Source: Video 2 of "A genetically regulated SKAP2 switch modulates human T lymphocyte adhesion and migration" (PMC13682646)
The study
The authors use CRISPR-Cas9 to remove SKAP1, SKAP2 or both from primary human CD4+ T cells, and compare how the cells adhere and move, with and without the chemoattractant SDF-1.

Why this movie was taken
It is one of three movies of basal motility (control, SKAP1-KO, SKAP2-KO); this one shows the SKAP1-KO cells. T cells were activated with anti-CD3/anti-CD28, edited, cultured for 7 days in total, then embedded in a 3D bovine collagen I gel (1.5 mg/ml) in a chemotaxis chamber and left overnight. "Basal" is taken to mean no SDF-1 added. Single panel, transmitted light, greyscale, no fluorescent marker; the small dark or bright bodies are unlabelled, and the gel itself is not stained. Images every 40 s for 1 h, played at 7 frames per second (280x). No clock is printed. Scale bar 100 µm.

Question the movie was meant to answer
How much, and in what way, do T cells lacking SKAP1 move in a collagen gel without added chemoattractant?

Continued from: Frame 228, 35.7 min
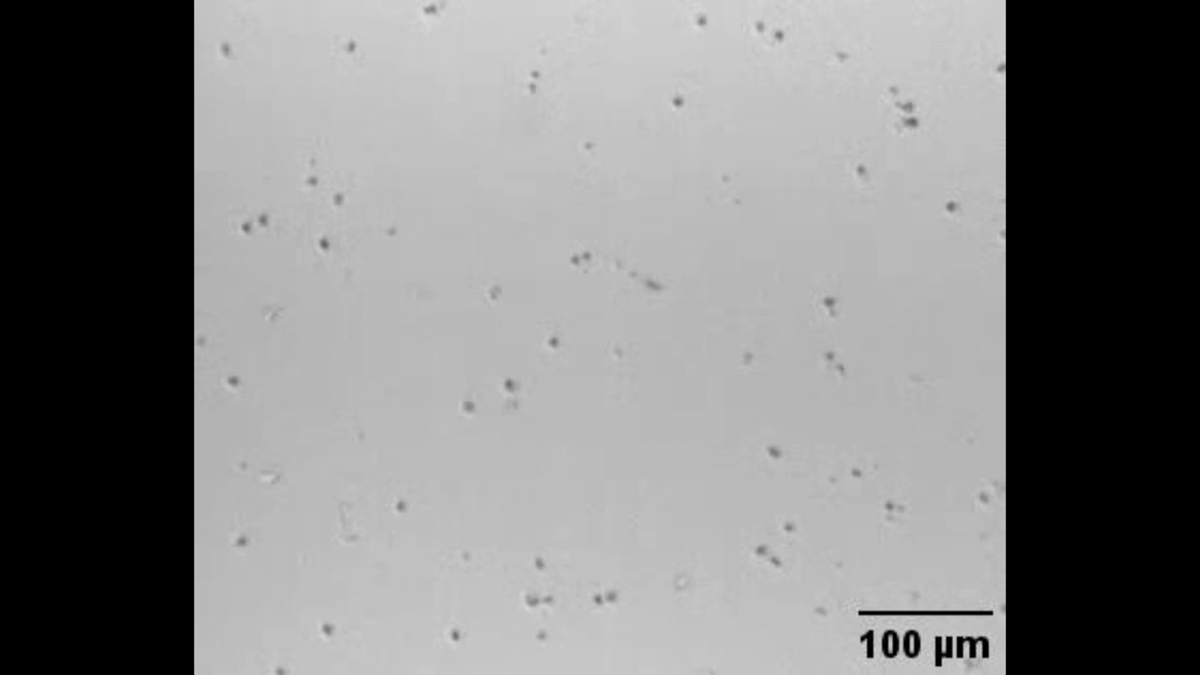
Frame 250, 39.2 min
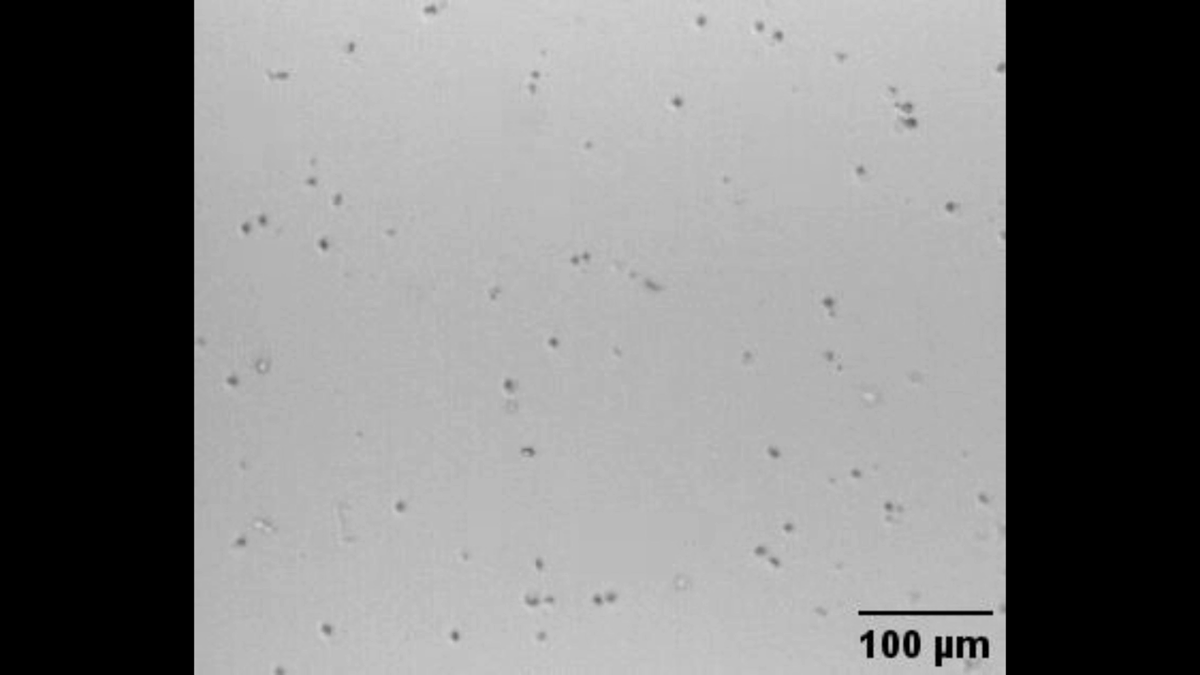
The motile SKAP1-lacking cells keep running without SDF-1, and their encounters again fail to hold them. On the right, the migrant that had darkened beside its second dark neighbour stretches away by 36.4 min, then becomes pale and ring-like about 27 µm from its start. Its stop was therefore brief, arguing against lasting adhesion there; thinning could reflect squeezing out through a pore.

The dark crawler left of centre curves below the stationary cell it seemed headed for and covers about 47 µm, near 14 µm/min, the fastest run noted here. It stays mostly dark, which supports the earlier view that darkness need not mean pausing. The upper-left newcomer re-extends and moves about 40 µm, while two pale cells on the left, alternating between stretched and ring-like, advance about 34 and 42 µm. Renewed actin protrusion and rear contraction probably drive these steps.

Most cells remain stationary.

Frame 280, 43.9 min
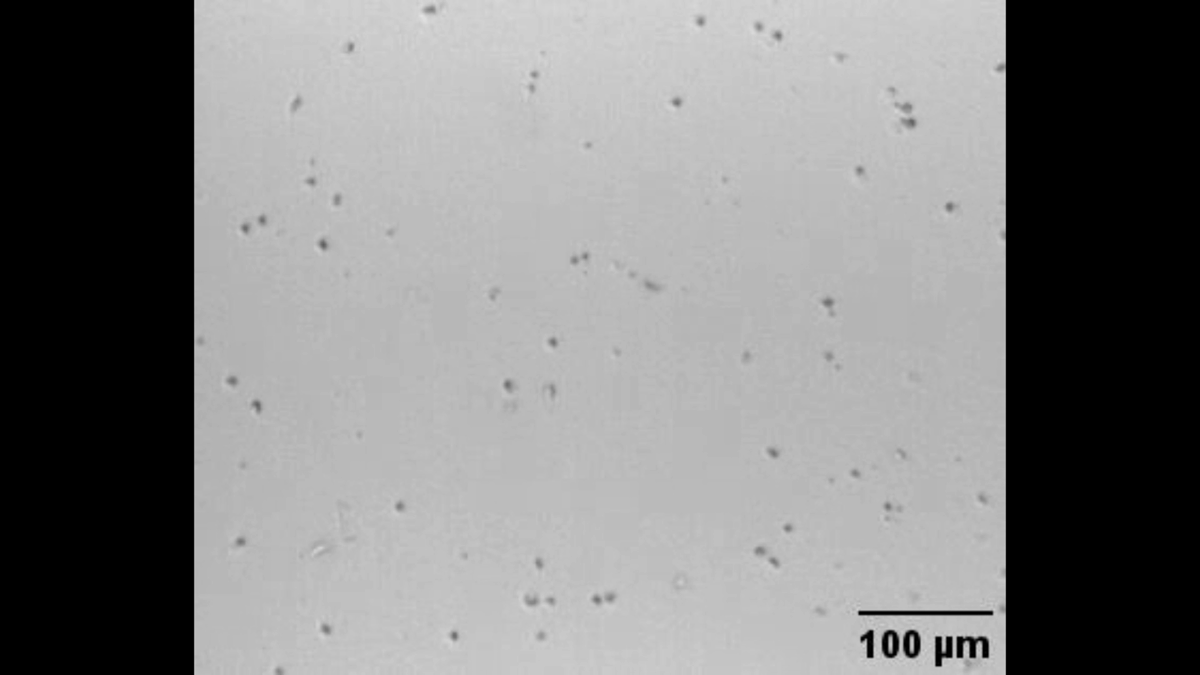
The motile SKAP1-lacking cells steer as well as run. The crawler left of centre heads along one course until 42.4 min, then turns sharply and runs beside a stationary dark cell, staying about 30 µm away. It covers about 50 µm of path (about 40 µm net), going from dark to ring-like to stretched. The upper-left newcomer moves about 15 µm, draws in its length, slows for nearly 2 min, then elongates on a new heading at nearly a right angle. Such a slow, compact phase before the turn suggests that the old actin front collapsed and a new one formed, although the gel could have blocked its path.

The right-hand migrant leaves its neighbours and travels about 45 µm, while two pale cells on the left advance about 28 and 44 µm. One darkens as it skirts a stationary cell without stopping. These five clear movers stand among some fifty visible bodies. The rest hardly move, but dead cells may be among them, so this is not a measure of the SKAP1 effect.

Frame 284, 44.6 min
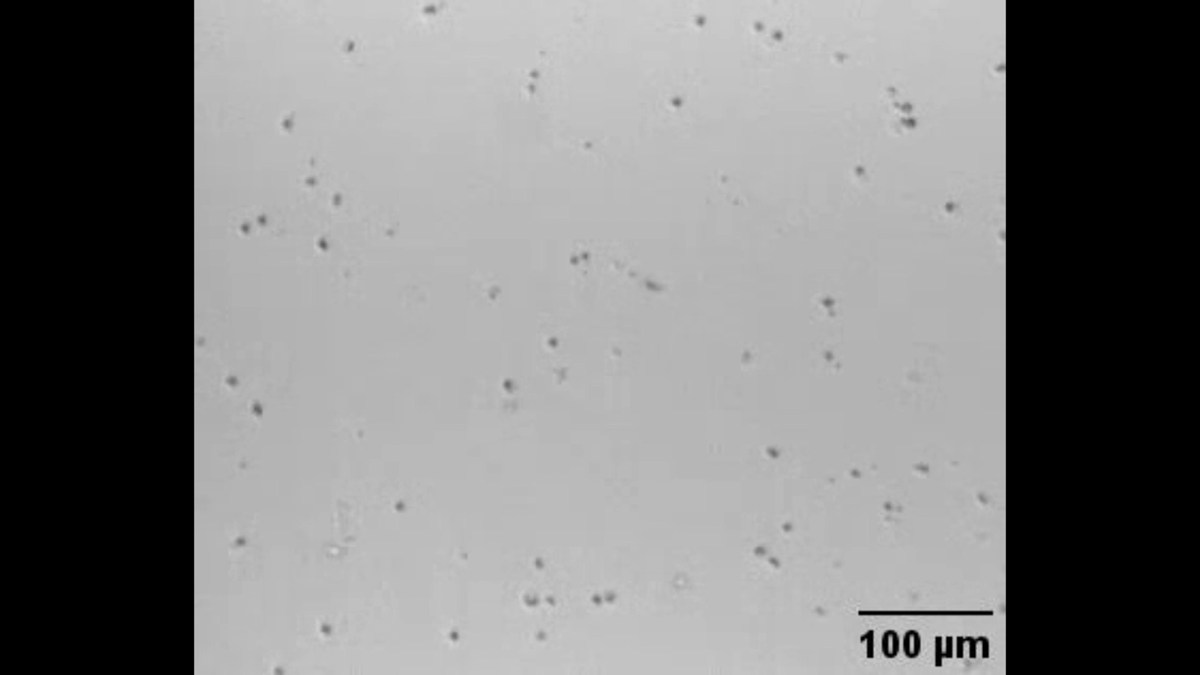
The motile SKAP1-lacking cells are mostly in the shortening half of their step, ending farther along rather than back where they stretched from. The upper-left newcomer commits to the heading it chose after its turn: it moves about 13 µm and becomes compact and dark, with a short extension left on its trailing side, probably a uropod that myosin II is still pulling in. On the lower left, a bright spindle-shaped cell rounds into a ring about 9 µm away.

The right-hand migrant advances roughly 15 µm, turning from pale to dark and oval. The crawler left of centre covers about 11 µm, going from stretched to irregular as it approaches a stationary dark cell still some 24 µm away, so its response cannot be judged yet.

These single-step rates, about 14-23 µm/min, mostly exceed the earlier averages. Rear retraction shifts a cell's centre quickly, so one 40 s step need not mean a faster run, and several cells stepping far together may be coincidence. Nearly all other cells stay put.

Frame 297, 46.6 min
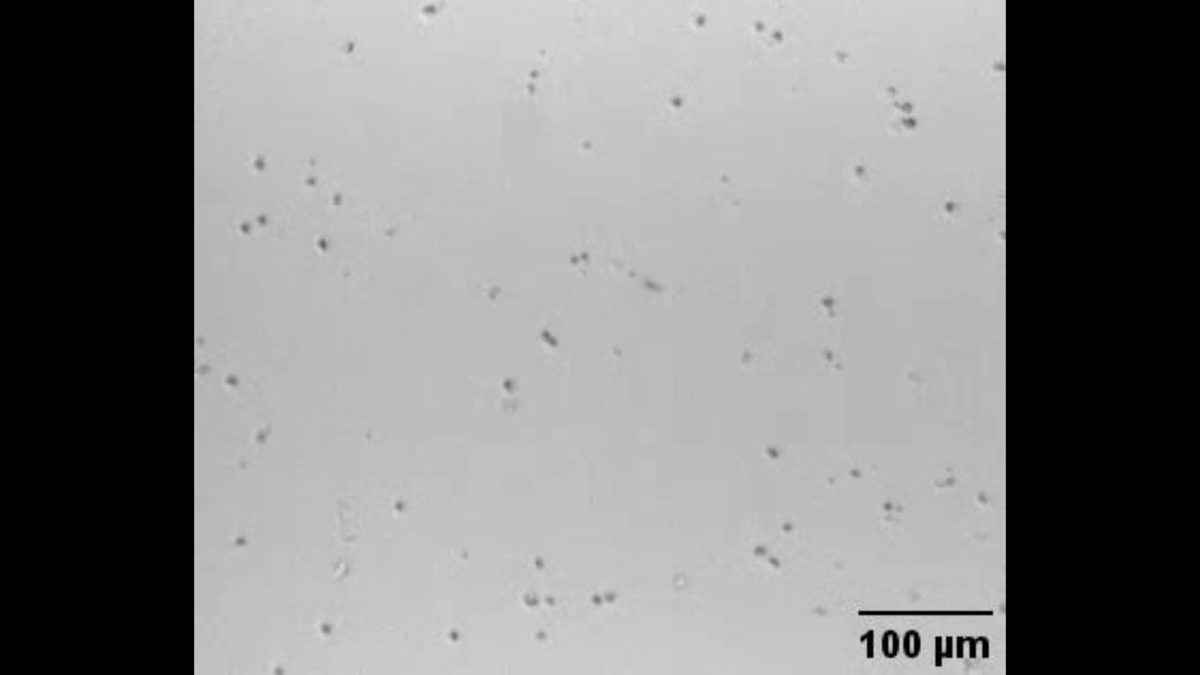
The crawler left of centre reaches the stationary dark cell it was approaching. It closes in by 45.2 min and merges with it in outline by 46.0. By 46.6 min the two form a single two-lobed body with centres only about 9 µm apart, so they are touching or overlapping in depth. Earlier encounters did not last, and whether this one does cannot be judged yet.

The upper-left newcomer holds its new heading for about 31 µm, stretching pale and then rounding up dark. At about 15 µm/min over 2 min, it matches or exceeds the fastest runs noted so far, so sustained fast crawling remains possible without SKAP1.

At lower left, a dark cell moves slowly, stretches into a thin, curved shape, then shifts about 12 µm on a different course and shortens, probably as a new actin front takes over and myosin II retracts the rear. The bright ring-like cell below it turns and becomes spindle-shaped, about 12 µm net. The right-hand migrant advances about 18 µm and pales, and another cell enters at the left edge. Most cells remain stationary.

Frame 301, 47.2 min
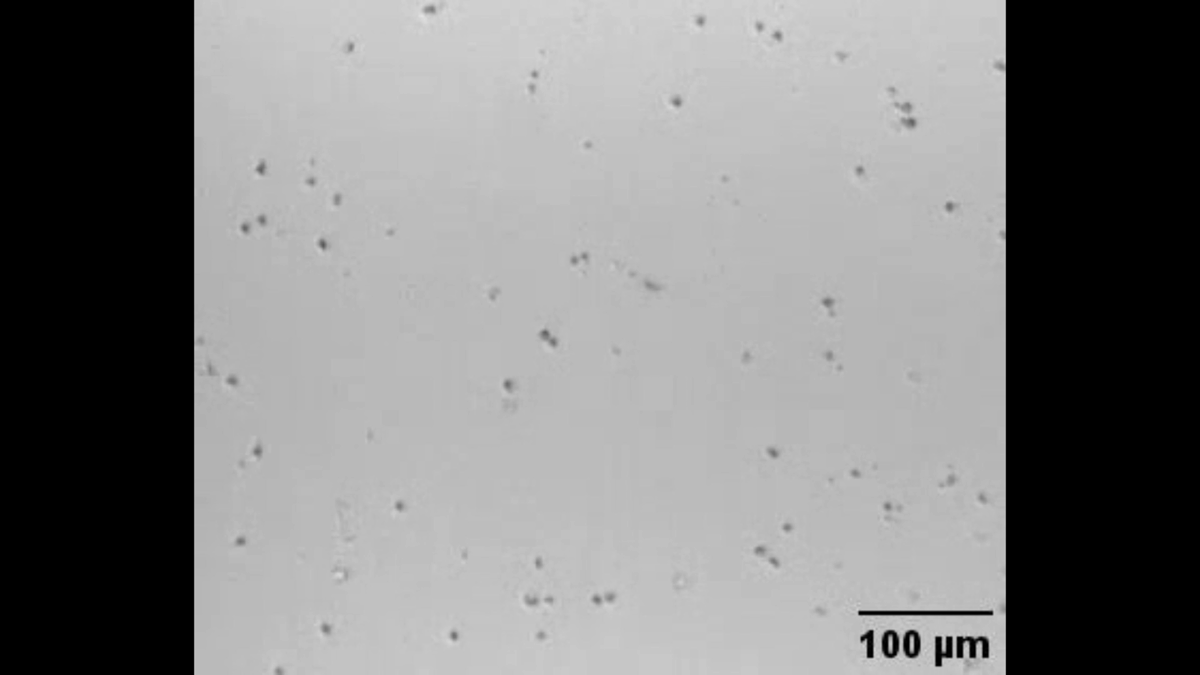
The lower-left dark cell is driving its next step: it moves another 12 µm or so, toward a small faint body, and becomes more compact and darker. The short, thin projection left on its trailing side is probably a uropod that myosin II is still retracting. Just inside the left edge, the recent entrant does the opposite, drawing out from an oval into a narrow, pointed form and advancing only about 5 µm. That fits actin-driven extension, or squeezing into a pore, before the body follows.

The bright spindle at lower left rounds back into a ring with a shift of only about 4 µm, so large shape changes need not carry a cell far. The upper-left dark cell, probably the recent fast runner, creeps about 3 µm and seems to be pausing.

The left-of-centre crawler and its neighbour still form a pair, now as two clearer lobes. Their encounter has lasted at least another image, but contact, overlap in depth and a brief stop all remain possible. Most cells stay put.

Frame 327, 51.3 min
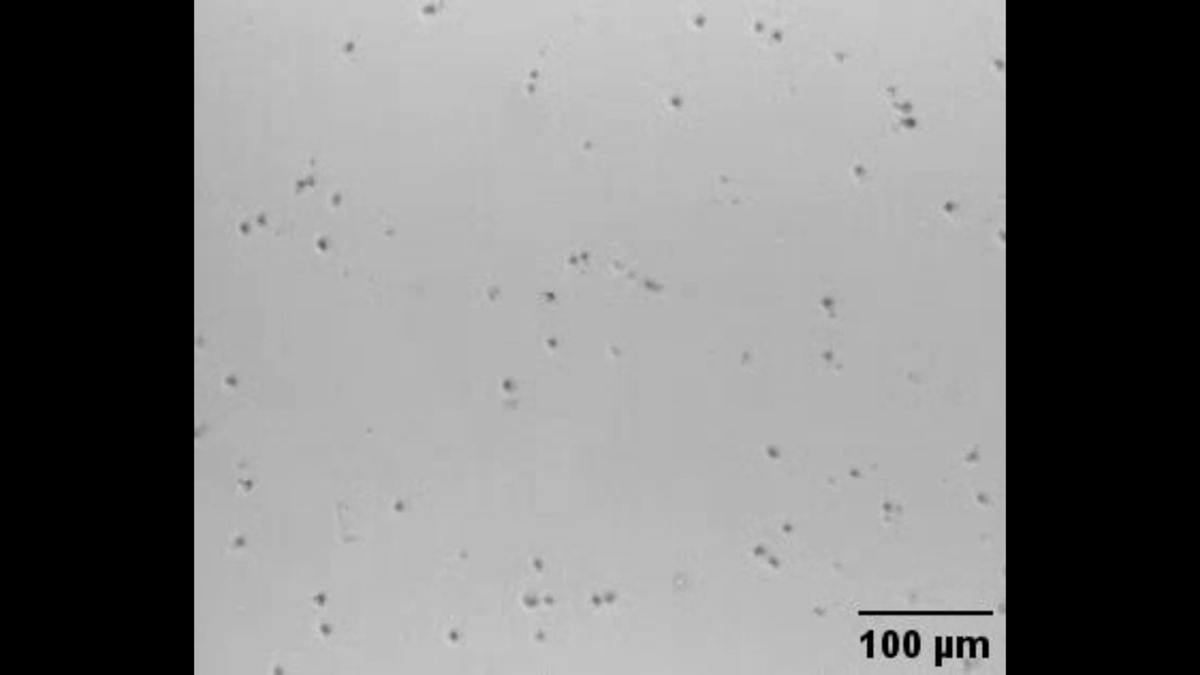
The motile SKAP1-lacking cells separate from neighbours and resume crawling after short pauses. The left-of-centre pair splits: after 47.9 min one cell, presumably the crawler, stretches into a thin form, and by 49.3 min it stands compact about 28 µm away, then stays there for two minutes. The encounter was temporary, and the later stop in open gel shows that a pause needs no visible neighbour.

At the left edge, the entrant comes within about 12 µm of a dark cell, stalls, then reverses and reaches the field's edge. The upper-left runner restarts after 47.9 min, elongates and travels about 27 µm net to a stationary dark cell; whether it stays there is unknown.

The bright ring at lower left darkens, thins and ends as a compact dark cell about 21 µm away, linking these appearances within one motile cell, though depth may contribute. The dark cell above it skirts the faint body at only 6-7 µm/min, while a cell on the right also advances about 20 µm. Most others stay put.

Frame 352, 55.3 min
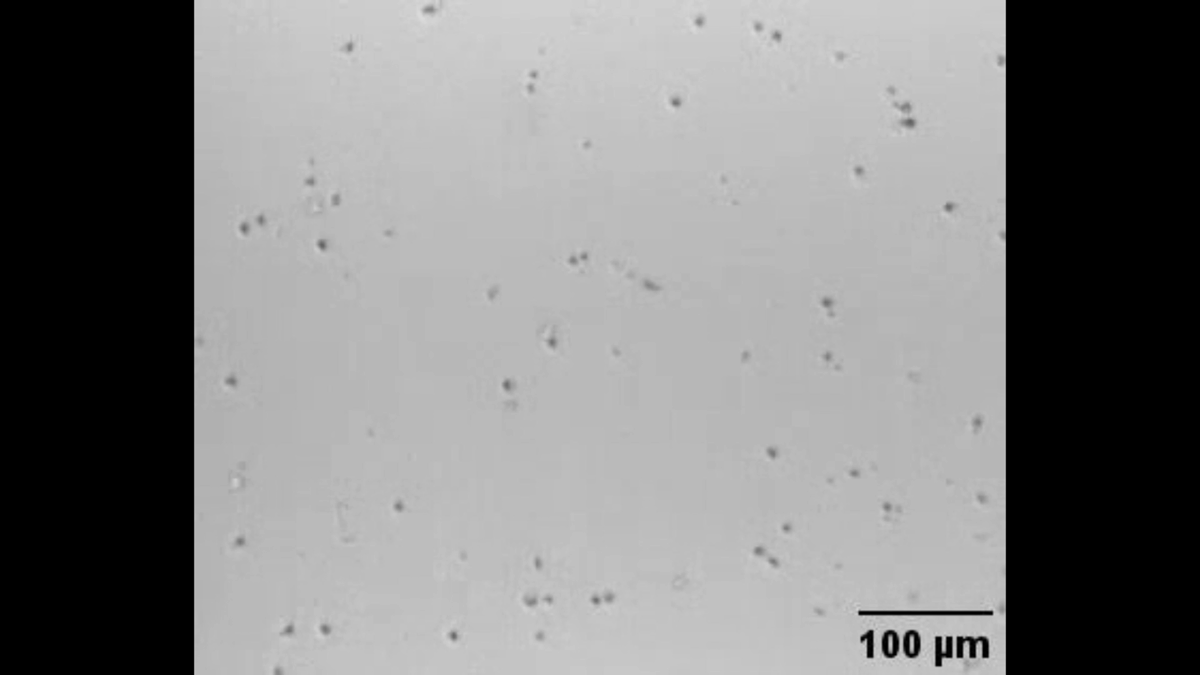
The motile SKAP1-lacking cells keep restarting, turning and leaving neighbours. The left-of-centre crawler ends its pause by going from dark to ring-like almost in place at 52.0-52.6 min, then travels about 25 µm to a stationary dark cell, possibly its former partner. They now touch or overlap in depth. Changing shape before moving fits a new actin front forming before the body advances. The upper-left runner meets its stationary neighbour only briefly, leaving by 52.6 min and ending ring-like about 16 µm away.

At lower left, one cell circles the faint body, turning from dark to bright: about 36 µm of path yields only 8 µm net, so it is repolarizing rather than idle. The compact dark cell below covers about 33 µm, passing another cell while staying dark. Near the right edge, a migrant advances about 24 µm, mostly late in the interval. The left-edge entrant leaves the field, and most other cells stay put.

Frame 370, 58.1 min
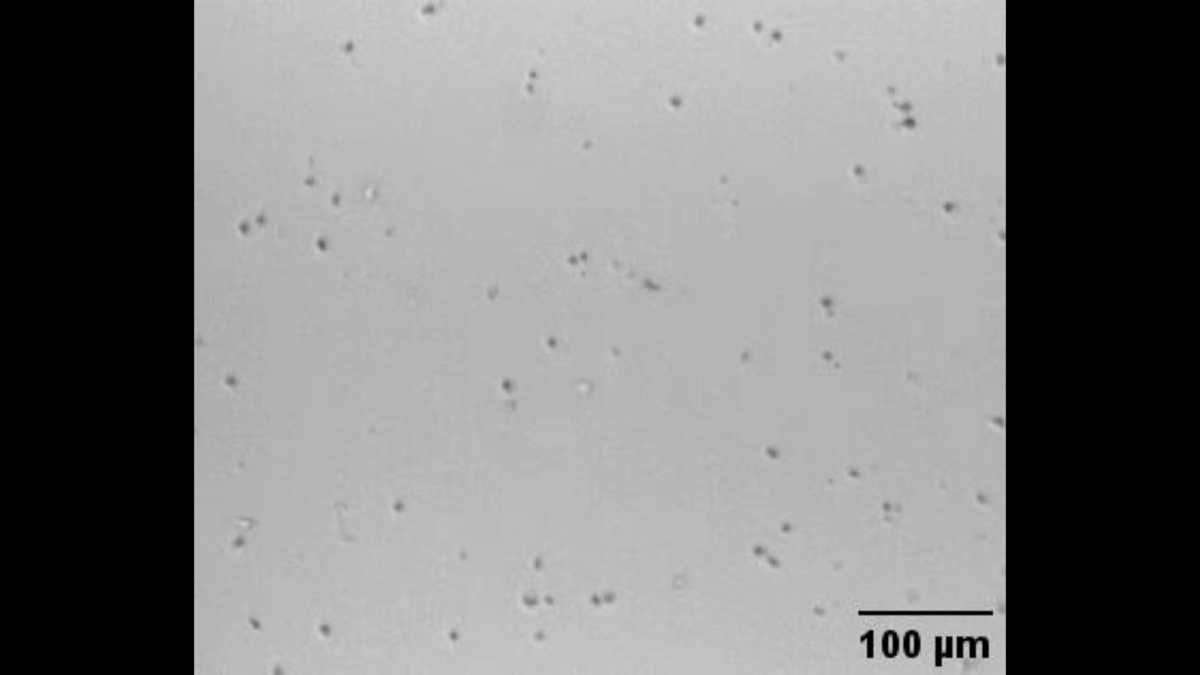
The motile SKAP1-lacking cells end the hour still fast and polarized, and again neighbours fail to hold them. The left-of-centre crawler passes beside or over the stationary dark cell: the two merge in outline at 56.2 min, it emerges pale on the far side by 56.7, and it is ring-like about 41 µm beyond by 58.1. The dark cell does not shift, so the crawler neither drags it along nor stays bound.

The upper-left runner slips past another stationary cell and covers about 42 µm, near 15 µm/min. At lower left, the circling cell leaves the faint body and travels about 33 µm, then lies stretched close to a dark cell; whether it stops there is unknown. Below it, the compact migrant advances about 25 µm, briefly elongating, while the right-hand migrant stretches out at the field's edge.

Sustained actin protrusion and rear contraction probably drive these runs, without added SDF-1. Most other cells remain stationary, and only the control movie can show whether losing SKAP1 changes that fraction or speed.

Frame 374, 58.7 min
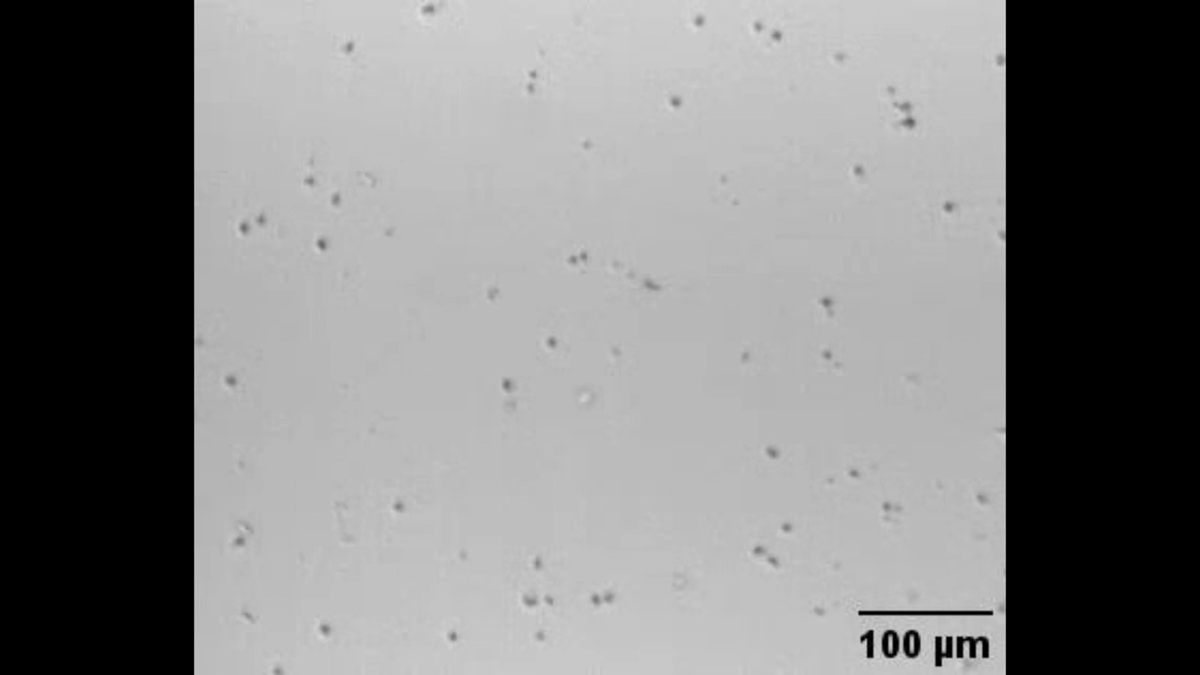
The motile SKAP1-lacking cells are at different stages of their crawling cycle as the hour closes. The upper-left runner advances about 11 µm, going from a compact bright body to a pale, bent one, as expected if actin-driven extension is starting its next step. At lower left, the compact migrant likewise thins into a short spindle and moves about 8 µm.

The cell that had lain stretched near a dark neighbour instead shortens into an irregular ring, and its centre ends roughly 10 µm from the neighbour's. Myosin II is probably drawing it in, but contact, depth overlap and a brief stop remain possible, and the hour is too nearly over to tell.

The left-of-centre crawler moves about 8 µm farther from the stationary cell it passed, staying ring-like, so a rounded outline need not mean a pause. The right-hand migrant is slipping out of the field. Nearly all other cells stay put.

